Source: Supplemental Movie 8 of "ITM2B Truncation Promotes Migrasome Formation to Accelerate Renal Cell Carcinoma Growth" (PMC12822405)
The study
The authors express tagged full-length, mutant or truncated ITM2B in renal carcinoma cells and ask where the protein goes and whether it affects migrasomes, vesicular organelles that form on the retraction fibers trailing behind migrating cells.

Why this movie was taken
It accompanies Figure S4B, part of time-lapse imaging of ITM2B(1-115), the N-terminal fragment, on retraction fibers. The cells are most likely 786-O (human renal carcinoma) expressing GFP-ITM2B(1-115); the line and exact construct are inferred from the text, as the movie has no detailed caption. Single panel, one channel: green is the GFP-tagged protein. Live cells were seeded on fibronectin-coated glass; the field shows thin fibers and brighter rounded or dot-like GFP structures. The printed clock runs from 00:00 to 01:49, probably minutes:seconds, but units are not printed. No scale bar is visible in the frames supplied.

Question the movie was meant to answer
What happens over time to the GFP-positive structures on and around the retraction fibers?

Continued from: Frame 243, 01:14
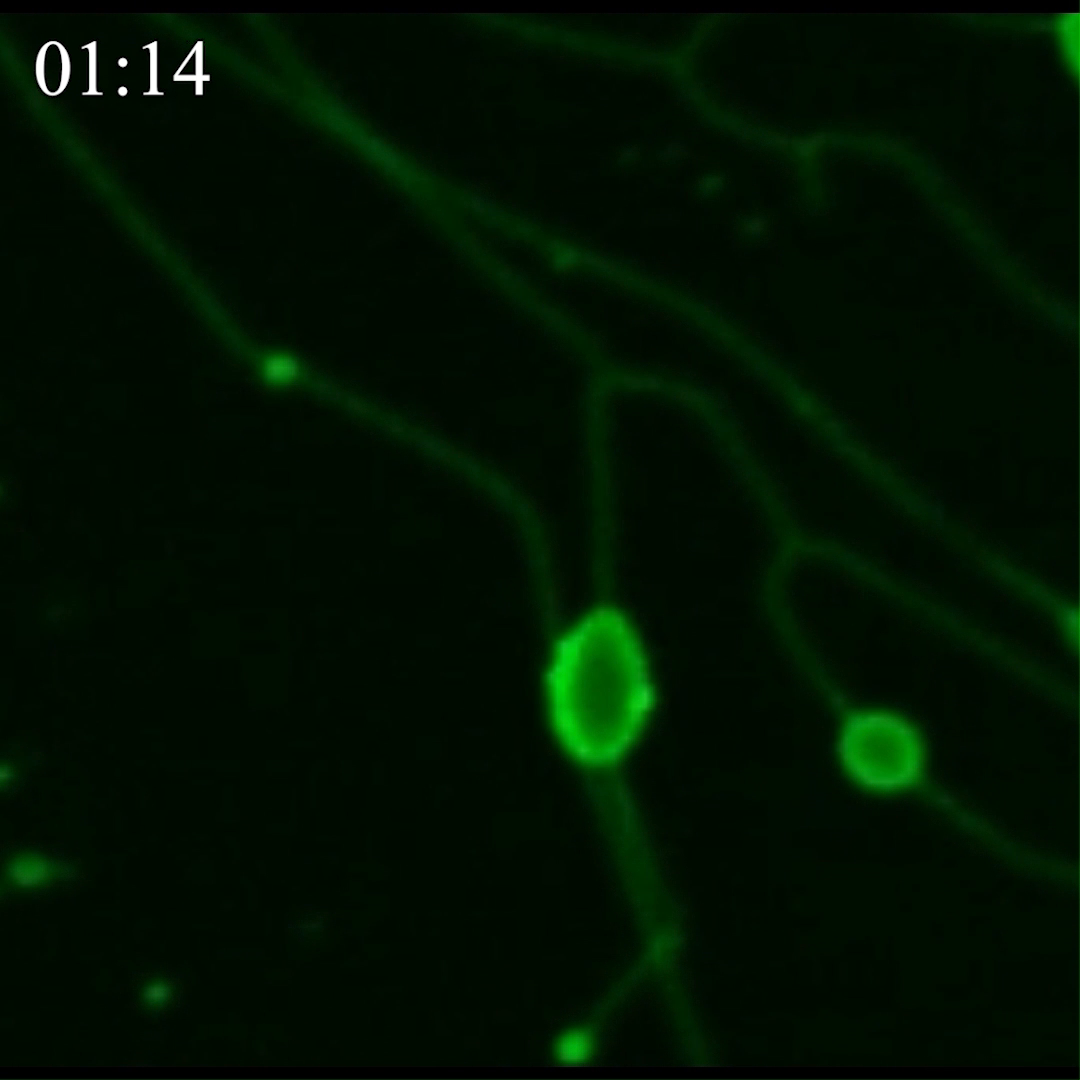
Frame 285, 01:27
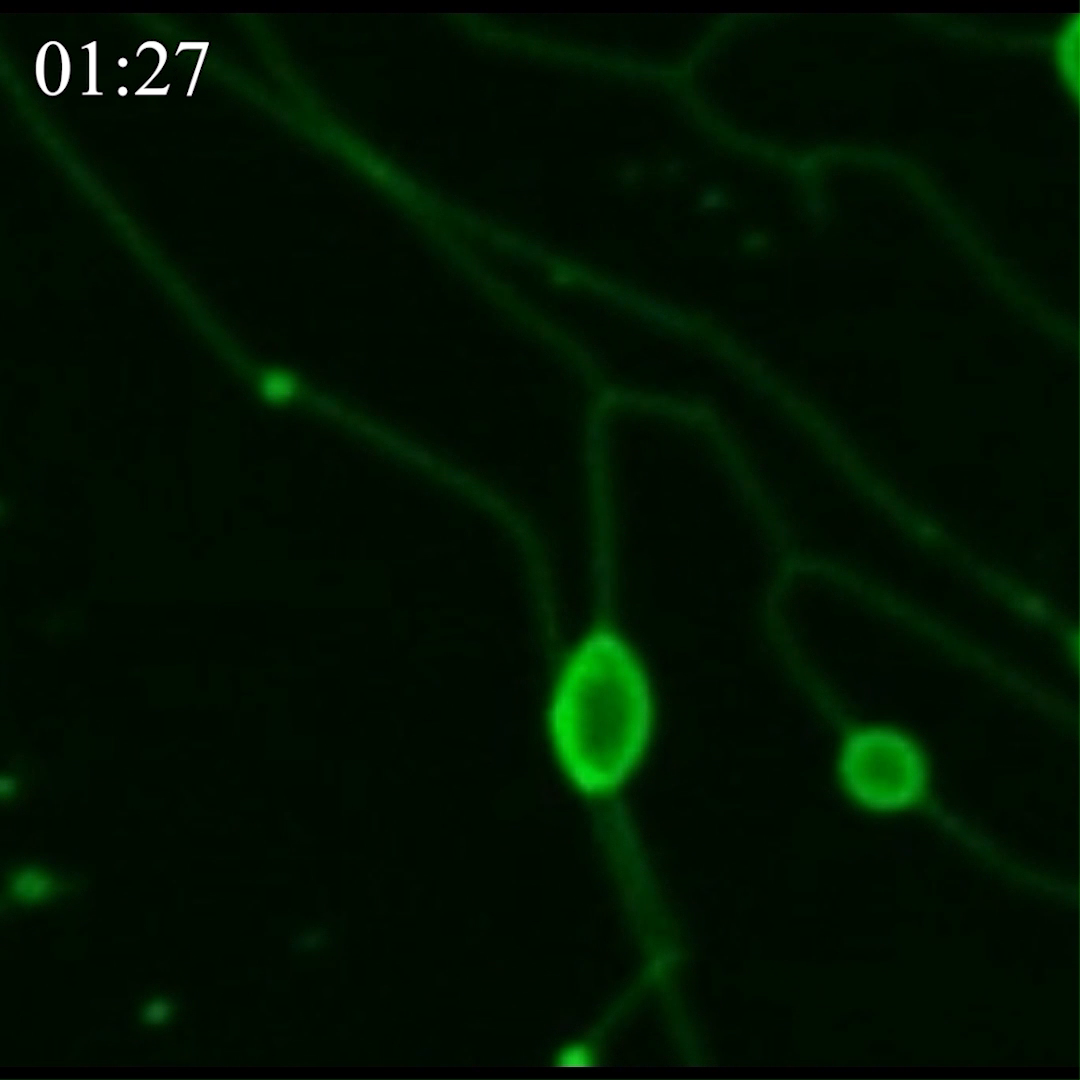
ITM2B(1-115)-carrying material in the fiber tubes is mobile again. The mobile swelling on the long neighbouring fiber moves away from the fixed punctum by 01:18, back toward it by 01:20, and is clearly farther away at 01:25 and 01:27. No firm obstacle held it at its last stop, and the back-and-forth looks diffusive. At 01:18 a second, brighter swelling appears on the same fiber next to a large bright body near the fiber's far end, where none was visible before. It has probably slid out of that body, moves off by about a quarter of a large-vesicle length by 01:22, then stays there, perhaps more tightly held.

The large vesicle keeps remodelling. A bright knob fills the upper neck from 01:16 to 01:19, another body juts low on the right flank at 01:18, and by 01:20 material lies just inside the upper pole. At 01:22 the right shoulder, right mid-flank and left flank all carry bright sites; by 01:27 the rim is nearly smooth. The neck material returned to the vesicle side and no punctum is seen entering the upper fiber, so the neck may impede exit.

The vesicle has also crept slowly back down its fiber and by 01:27 has recovered roughly half of the slide made at 00:36–00:37, so it is held elastically or loosely and not locked in place. It stays attached without visible release, and its smaller neighbour remains smooth.

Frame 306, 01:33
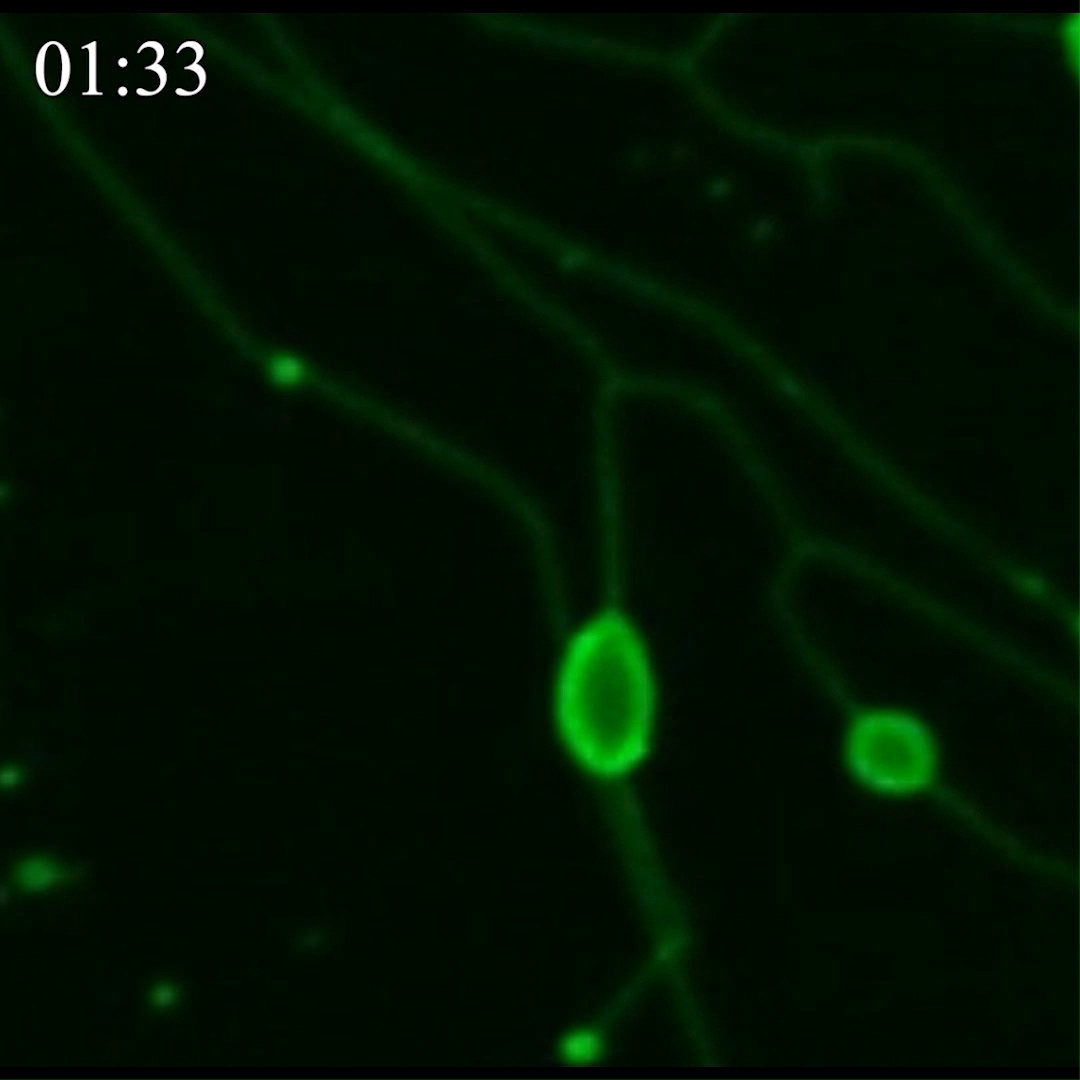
The large vesicle appears to handle two ITM2B(1-115)-carrying bodies or curved domains at once on its right side. From the smooth rim at 01:27, bumps appear on the right shoulder and low on the same flank at 01:28. By 01:30 bright material lies near the upper and lower poles; at 01:31 the upper neck is bright and a knob juts from mid-flank. At 01:32 sites reappear on the shoulder and low flank, and by 01:33 only the low one remains clear. If these are the same two bodies, they parted and returned without visibly entering either fiber, which fits reversible wandering and again suggests that the necks impede exit.

On the long neighbouring fiber, the mobile swelling barely moves until 01:29, then slides back toward the fixed punctum, mostly by 01:31. The more distant swelling stays put, supporting local retention. This reversal strengthens the diffusive reading, although pauses may reflect weak contacts.

The large vesicle stays attached without visible release, and its smaller neighbour remains free of knobs.

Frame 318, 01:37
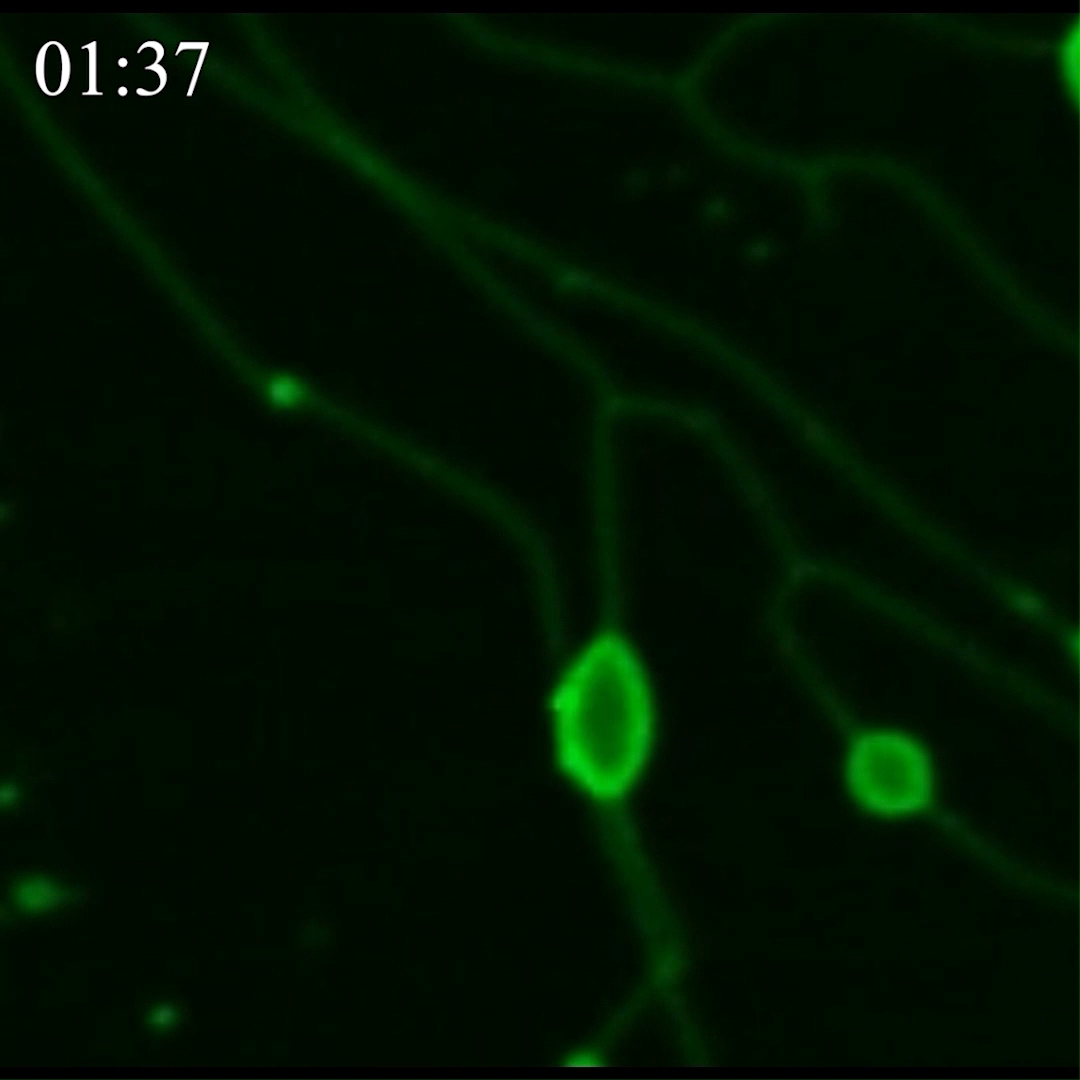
The large vesicle's ITM2B(1-115)-carrying bodies or curved domains keep appearing on alternating flanks, which one body following the rim would not easily explain. The low right knob lasts into 01:34, then gives way to a bulge on the left flank. By 01:35 a knob sits at right mid-flank, and at 01:36 that is replaced by one on the left shoulder. At 01:37 a sharp knob lies at left mid-flank, with a second bump low on the same side. The shoulder body may have slid down, but the switches between sides probably reflect separate bodies entering and leaving focus, or crossing the vesicle's face.

On the long neighbouring fiber, the mobile swelling reverses again: it moves away from the fixed punctum by 01:35 and remains farther away, though faint, at 01:37. Another reversal fits diffusion along the tube, while the more distant swelling stays held.

The large vesicle remains attached, with no visible release, and its smaller neighbour stays free of knobs.

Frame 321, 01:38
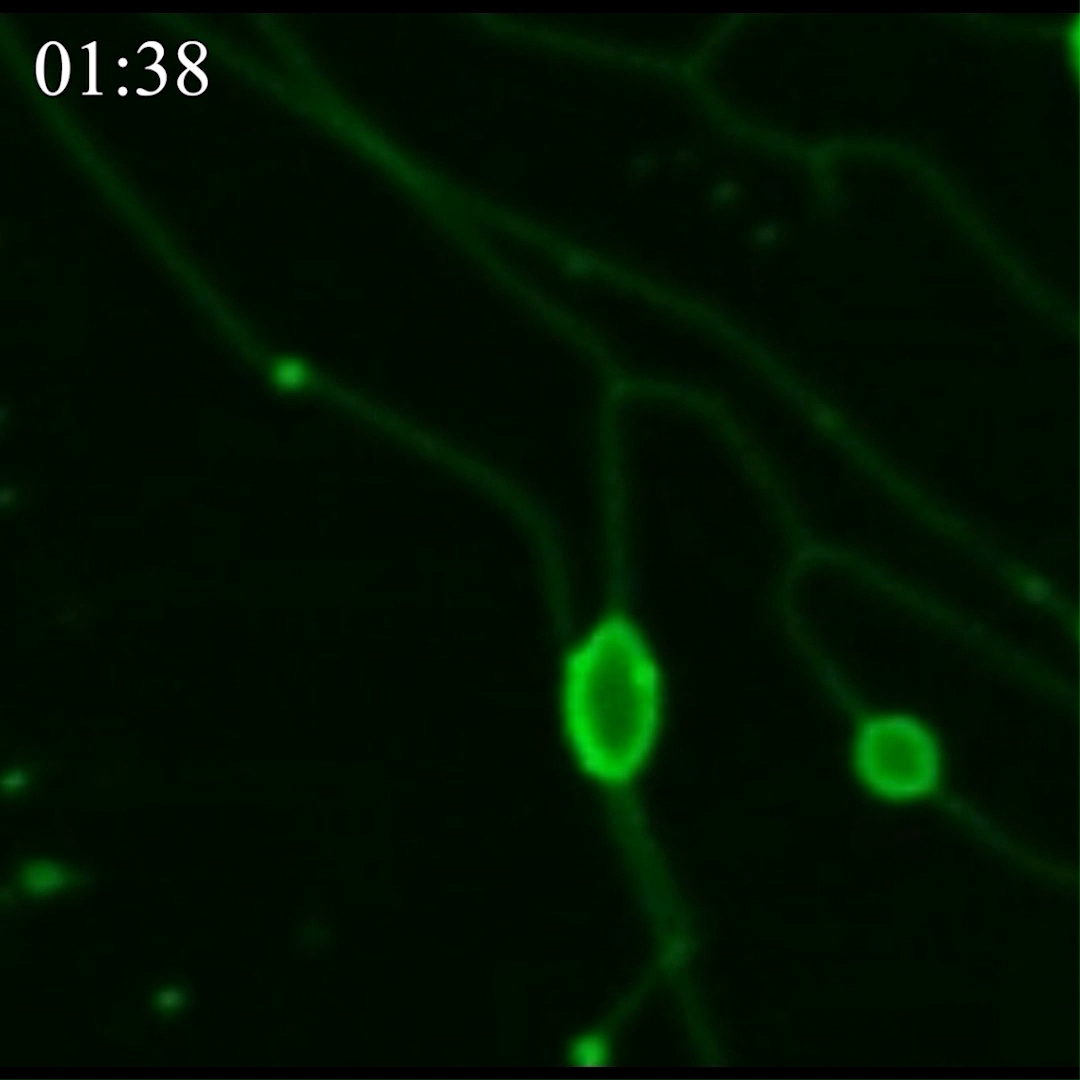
The large vesicle redistributes its ITM2B(1-115) material again in one image update. The sharp left mid-flank knob and the bump below it are replaced by a blunter thickening at the left shoulder, while a bright spot appears near the right shoulder, just inside the rim. If the left body is the one that seemed to slide down from that shoulder at 01:36–01:37, it has now backtracked, as expected for diffusion. The right spot could be a small vesicle under the membrane or a domain curving inward; it probably came from out of focus or across the vesicle's face, since no path is resolved.

On the long neighbouring fiber, the mobile swelling looks sharper but keeps nearly the same distance from the fixed punctum, so it is pausing. The large vesicle keeps its size, distance from the branch point and attachments, without visible release. Its smaller neighbour remains knob-free, and the network's shared shift is drift.

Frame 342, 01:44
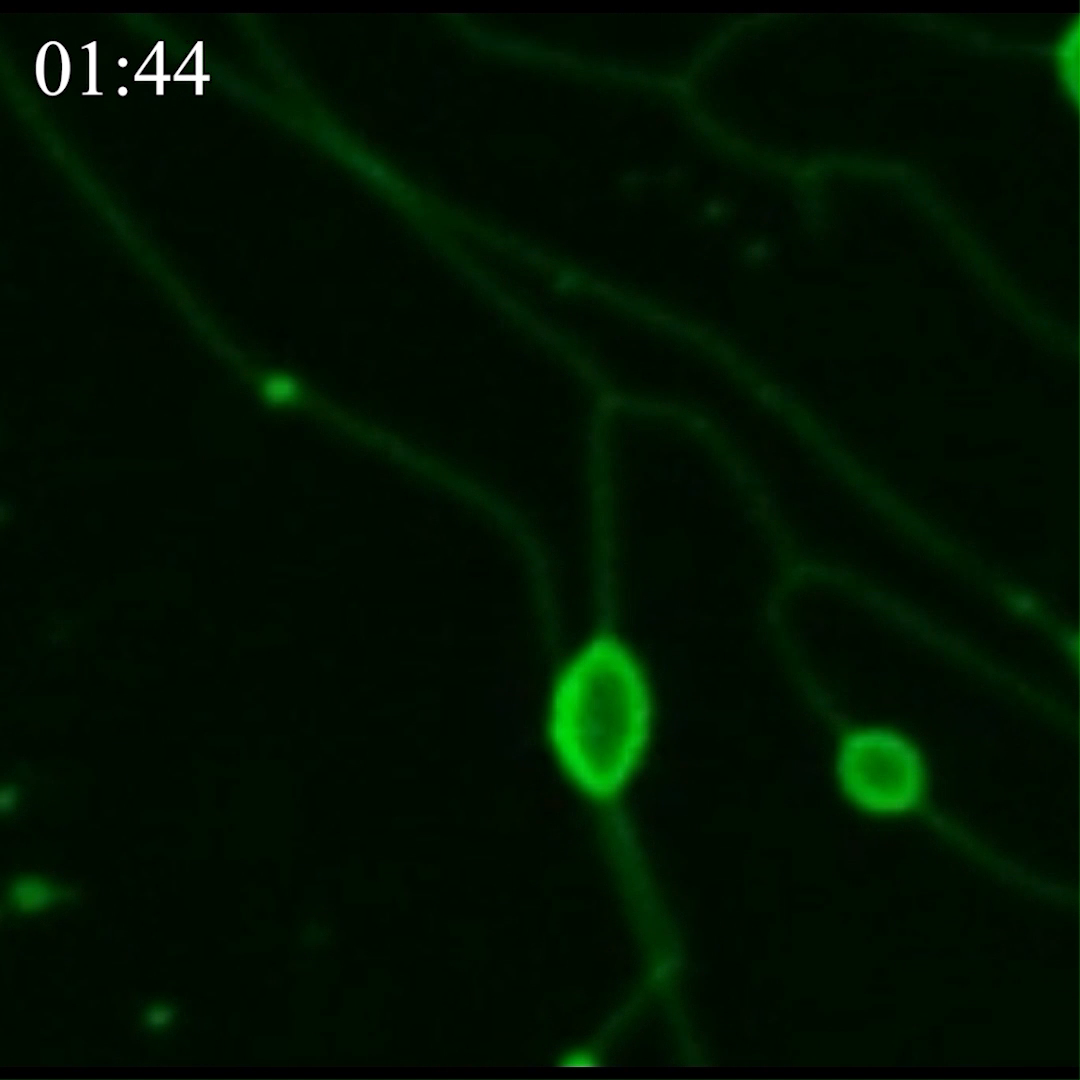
The large vesicle gathers several ITM2B(1-115)-carrying bodies or curved domains along its right side, then loses them from view. The left-shoulder thickening is gone by 01:39 while the right-shoulder spot remains. At 01:40 a knob juts from right mid-flank, with bright sites above and below it, so at least three bodies or domains probably share that side. By 01:41 only a spot just inside the rim near the upper pole is obvious. A shoulder spot at 01:42 and one on the other side of that pole at 01:43 could be one body crossing the pole. The rim is nearly smooth at 01:44, without visible release or entry into a fiber.

On the long neighbouring fiber, the mobile swelling appears to make a round trip. At 01:39 a faint swelling lies almost a large-vesicle length farther from the fixed punctum, and it comes back over the next images to near its old place by 01:42. After a brief stay it is fainter and has probably stepped closer to the fixed punctum by 01:44, assuming its identity is kept. Excursion and return fit diffusion with short pauses between moves. The smaller vesicle stays knob-free.

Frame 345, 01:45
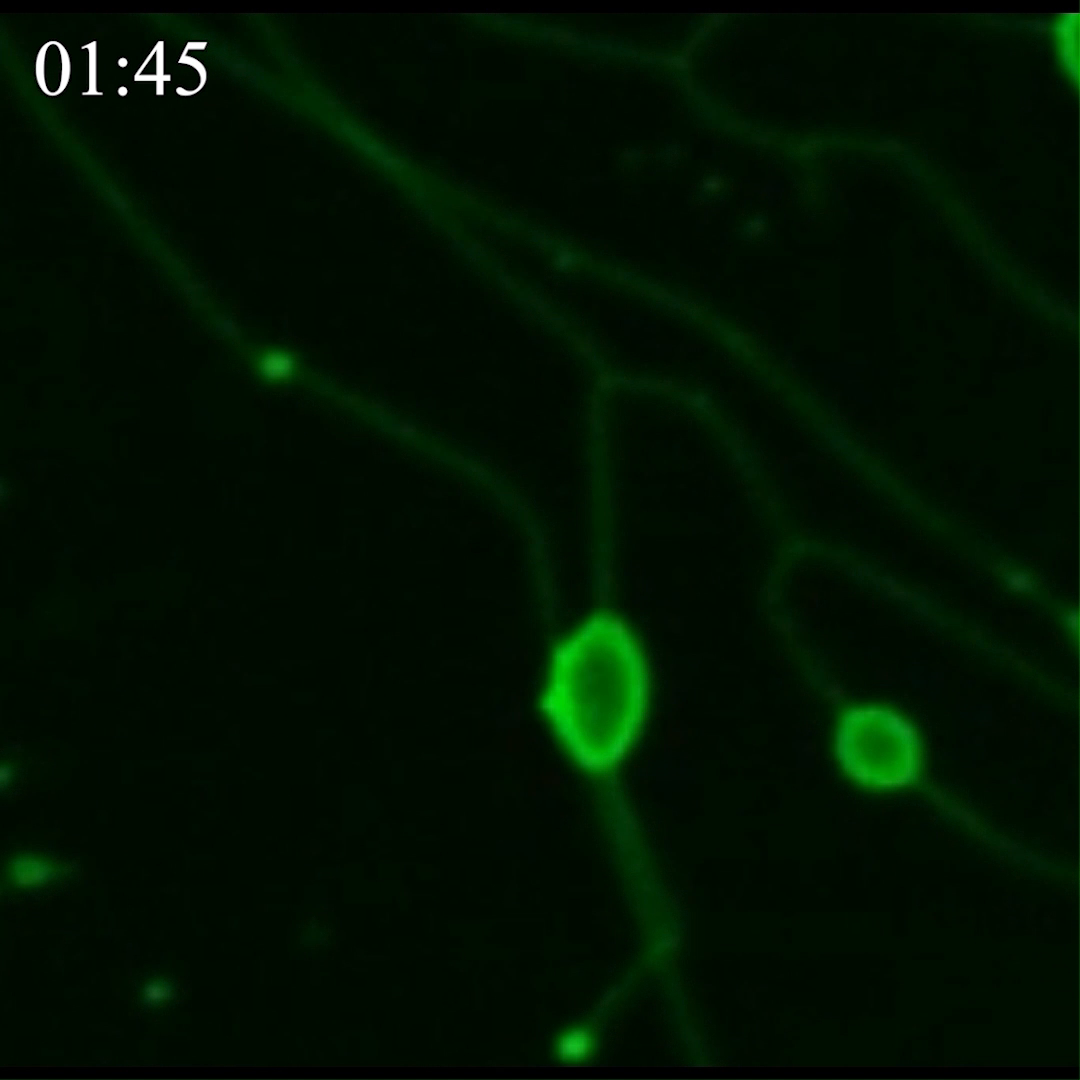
The large vesicle's smooth rim again proves short-lived: in one image update, a sharp knob carrying ITM2B(1-115) juts from the left mid-flank while the shoulder above it thickens and turns angular. The right side, crowded at 01:40, stays even. The knob sits close to where one projected at 01:37, so the bodies or curved domains probably went out of focus at 01:44 and remained with the vesicle, instead of dissolving into the membrane or leaving it. Nothing is seen approaching through a fiber, though a fast arrival could be missed. The knob and angular shoulder could be two bodies, or one whose curvature also bends the membrane nearby.

The knob stays joined to the rim, so this is not release. The vesicle keeps its size and its distance from the branch point, and its smaller neighbour stays knob-free. On the long neighbouring fiber, a dim, drawn-out swelling lies still closer to the fixed punctum than at 01:44. It is probably the mobile one continuing inward, blurred by its own movement, but it is too faint to be sure.

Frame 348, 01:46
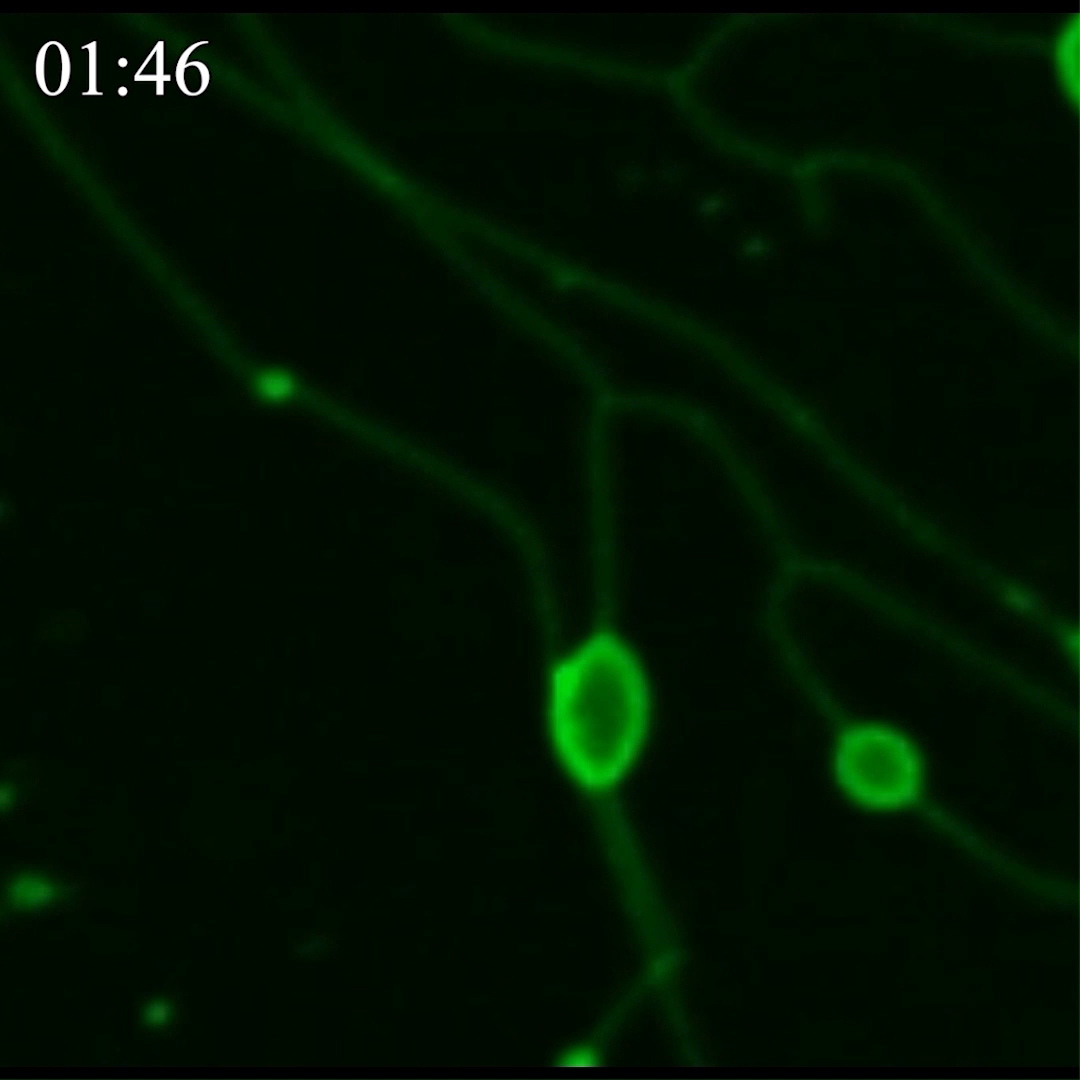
The large vesicle loses the sharp left mid-flank knob in a single image update, while ITM2B(1-115) material at the left shoulder becomes brighter and more compact, giving a step-like corner close to the adjoining left-hand fiber. If the knob and shoulder belonged to two bodies or curved domains, the lower one may have slid up to join the upper one. It could equally have left focus while the shoulder body stayed, since no intermediate path is resolved. The corner keeps bending the outline after the knob has gone, so the shoulder carries its own local curvature and was not just distorted by the knob.

No separate body appears outside the vesicle, so shedding is not supported, and its attachments persist. The smaller vesicle stays knob-free. On the long neighbouring fiber, a clear swelling is visible again, about half a large-vesicle length farther from the fixed punctum than the dim one at 01:45. It is probably the mobile swelling, which has reversed once more, but its identity cannot be confirmed. The network's shared shift is drift.

